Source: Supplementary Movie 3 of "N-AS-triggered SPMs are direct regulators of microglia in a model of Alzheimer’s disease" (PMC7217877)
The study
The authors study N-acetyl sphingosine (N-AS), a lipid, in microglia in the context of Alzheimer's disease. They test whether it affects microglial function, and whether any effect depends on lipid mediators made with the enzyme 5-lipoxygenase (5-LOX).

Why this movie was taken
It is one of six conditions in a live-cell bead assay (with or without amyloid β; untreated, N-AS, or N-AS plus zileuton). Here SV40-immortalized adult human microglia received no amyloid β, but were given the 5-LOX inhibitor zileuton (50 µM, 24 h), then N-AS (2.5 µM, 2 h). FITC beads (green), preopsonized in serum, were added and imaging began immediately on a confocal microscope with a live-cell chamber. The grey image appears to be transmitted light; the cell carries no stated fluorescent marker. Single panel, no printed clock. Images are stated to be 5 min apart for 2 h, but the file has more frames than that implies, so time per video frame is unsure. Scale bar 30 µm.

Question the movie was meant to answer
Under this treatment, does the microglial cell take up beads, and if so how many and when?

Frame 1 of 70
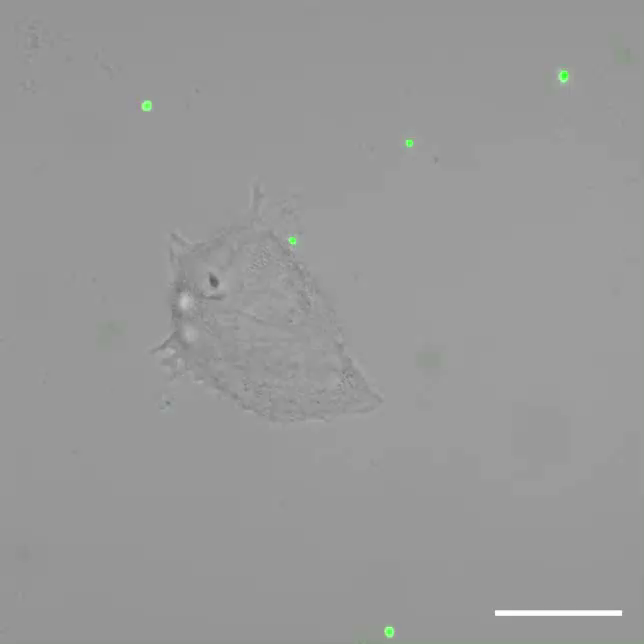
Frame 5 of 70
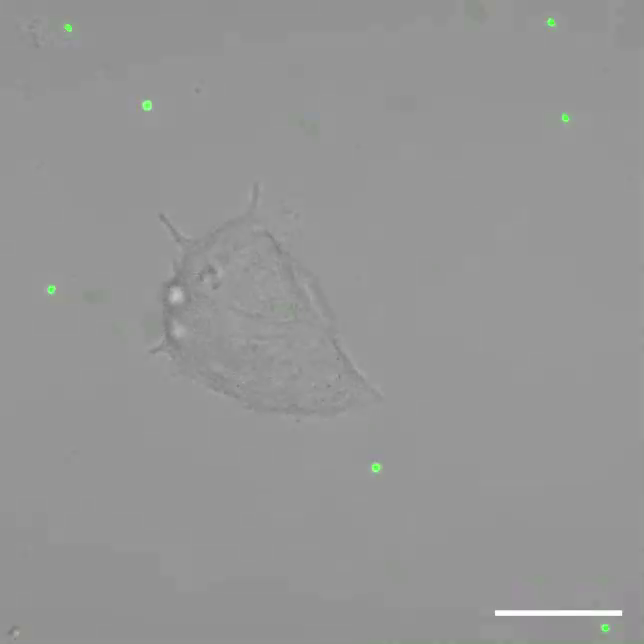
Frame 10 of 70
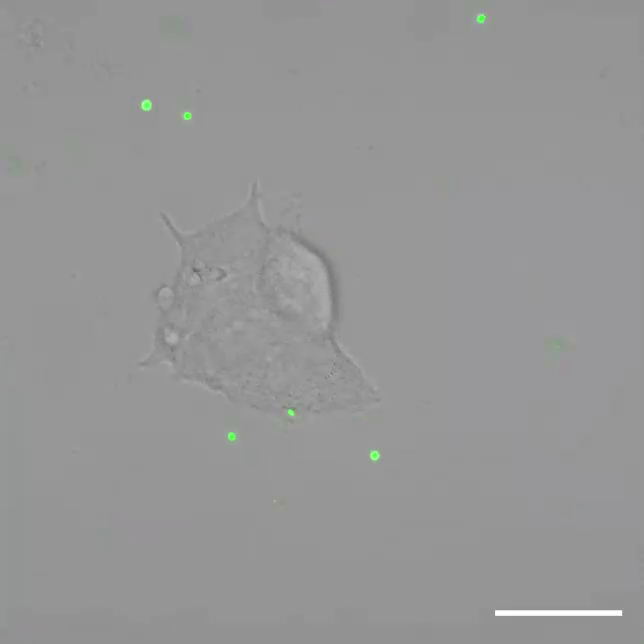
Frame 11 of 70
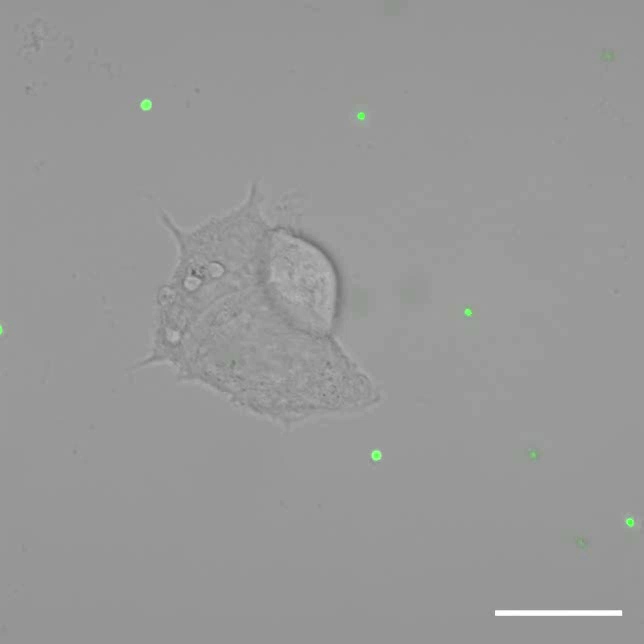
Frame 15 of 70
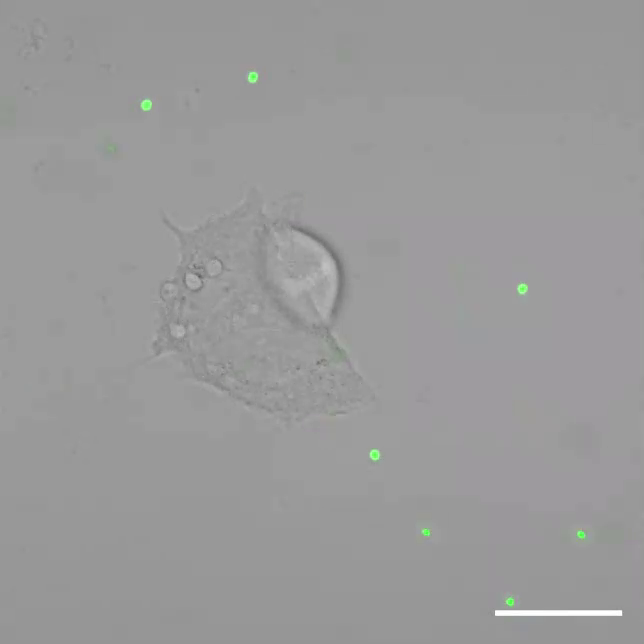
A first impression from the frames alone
Zero captures may be what chance contact alone predicts, because the cell covers little of the field. Seen: about seven sharp beads become or remain stationary on the dish by the end, including two from early on, others from about frames 26–34, and two more from about frames 60–62. None is retained by the cell. The cell covers, by eye, about 8% of the field. Inference: if retention depended only on area, fewer than one bead would be expected on the cell, so zero has little power to show impaired phagocytosis. The cell is also not stickier than bare dish in this sample. This changes the reading: the treatment may not have blocked anything.

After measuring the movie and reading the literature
Too few bead landings to judge uptake
In this movie seven beads settle on bare dish and none on the one cell, which covers only 7-9% of the view, so that zero alone cannot show that the drug blocked uptake; the single untreated control movie also shows no kept bead, although the paper plots about 10 to 15 beads eaten per cell for these two conditions.

What could not be tested comes first: there is one cell per condition and one focal plane, so true contacts, internalisation and cause are untested.

A phagocyte can only eat what touches it. This movie was made to show whether a human microglial cell given zileuton and then N-AS takes up opsonised beads. The first reader saw all settled beads on bare dish and argued that, with so small a cell, chance would give this.

The observation holds. Of 70 frames, 42 are distinct. Seven beads are stationary at the end, one from the first frame and six arriving later; 0 of 7 is on the cell, though one lies just beyond its edge. The cell covers 6.9-8.7% of the field. A test for persistent green finds nothing on this cell, yet finds beads riding on cells in Movies 2, 5 and 6.

The inference is partly right. A cell as sticky as dish would gain about half a bead, so zero is expected 57-64% of the time. The untreated cell of Movie 1 and the amyloid-only cell of Movie 4 also keep none. Zero in Movie 3 is therefore not evidence of a zileuton effect. The cell or a companion also divides.

Several measurements go against a pure chance-by-area account. Three of five other cells carry beads. Movie 2 carries two while its dish gains none. Passing beads near the cell exceed the area expectation in 5 of 5 other movies and fall below it only here, with loose masks. Movie 1 has 34 such sightings and no retention, so few passing beads need not be the whole reason. And zero is not powerless against every hypothesis: Supplementary Fig. 6f plots about 8-12 beads per cell for this condition, at which zero would be all but impossible.

Seen: in 6 of 6 movies the cell carries fewer visible beads than the lowest plotted point, and Fig. 6e shows the zileuton and untreated cells bare at 120 min. Untested: why. Other cells, denser fields, beads outside the plane or another counting rule could each explain it; I found no stated criterion for uptake and did not have the source data. I do not infer that the plotted result is wrong.

Separating contact from engulfment is established (PMC3305454); only its application to these movies is new. The decisive test is all six source movies per group, scored in three dimensions for contact, attachment and internalisation.

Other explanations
1. Zileuton lowers capture in this cell: 25% as a real contributor. For: Movie 2 retains 2, Movie 3 none; the paper plots about 10.5 v 14.8. Against: untreated Movie 1 retains none; Movie 6, with zileuton, retains at least 1. Untested: one cell each.
2. Mitosis suppresses capture: 25% as a contributor. For: a rounded body appears in frames 10-24 and splits in frames 25-30. Against: no capture in frames 35-70 either; in the frames I viewed Movies 1 and 4 show no division of the tracked cell and also retain none. That mitotic cells take up less is general knowledge, not tested here.
3. Beads were taken up but lie out of the single imaged plane: 15%. For: one plane only; sensitivity to beads far out of focus is not measured. Against: no dim persistent green above 8 grey levels on the Movie 3 cell, while the blurred first part of the Movie 6 bead is caught.
4. Display or frame artefact: below 5%; duplicates do not change the tracks.
5. The movies are unrepresentative, or plotted counts come from other cells, denser fields or another counting rule: cannot tell.

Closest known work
Nearest opened: PMC3305454, live video of macrophages and Candida that separates migration, contact and engulfment after contact. Same: uptake should be judged per contact. Different: organism, target, many cells. What is left as new is only its application to these six movies.
PMC5902554 (opened): the same group's bead assay in brain slices; no per-contact normalisation in the passages returned.
PMC4238376, PMC3809565 (abstracts only): staged or dynamic video analysis of phagocytosis.
PMC3012653 (abstract only): particle transport sets the dose reaching cells in a dish.
PMC2527561 (abstract only): separates bound from internalised beads.
None of these was seen to address this dataset.

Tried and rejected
Automatic texture masks were too loose (halo, debris, background) and were replaced by hand polygons for Movie 3 only, at two frames; area expectations for the other movies still use the loose masks and are given as such. Pooled cell-to-dish rates over six movies were not tested: amyloid debris, beads already present in frame 1, and one cell per condition make them unsafe. Passing beads could not be called contacts, because height is unknown, and some sightings are broken tracks of retained beads. Exact minutes per image were left unset: 42-44 distinct images do not fit 25 images at 5 min.

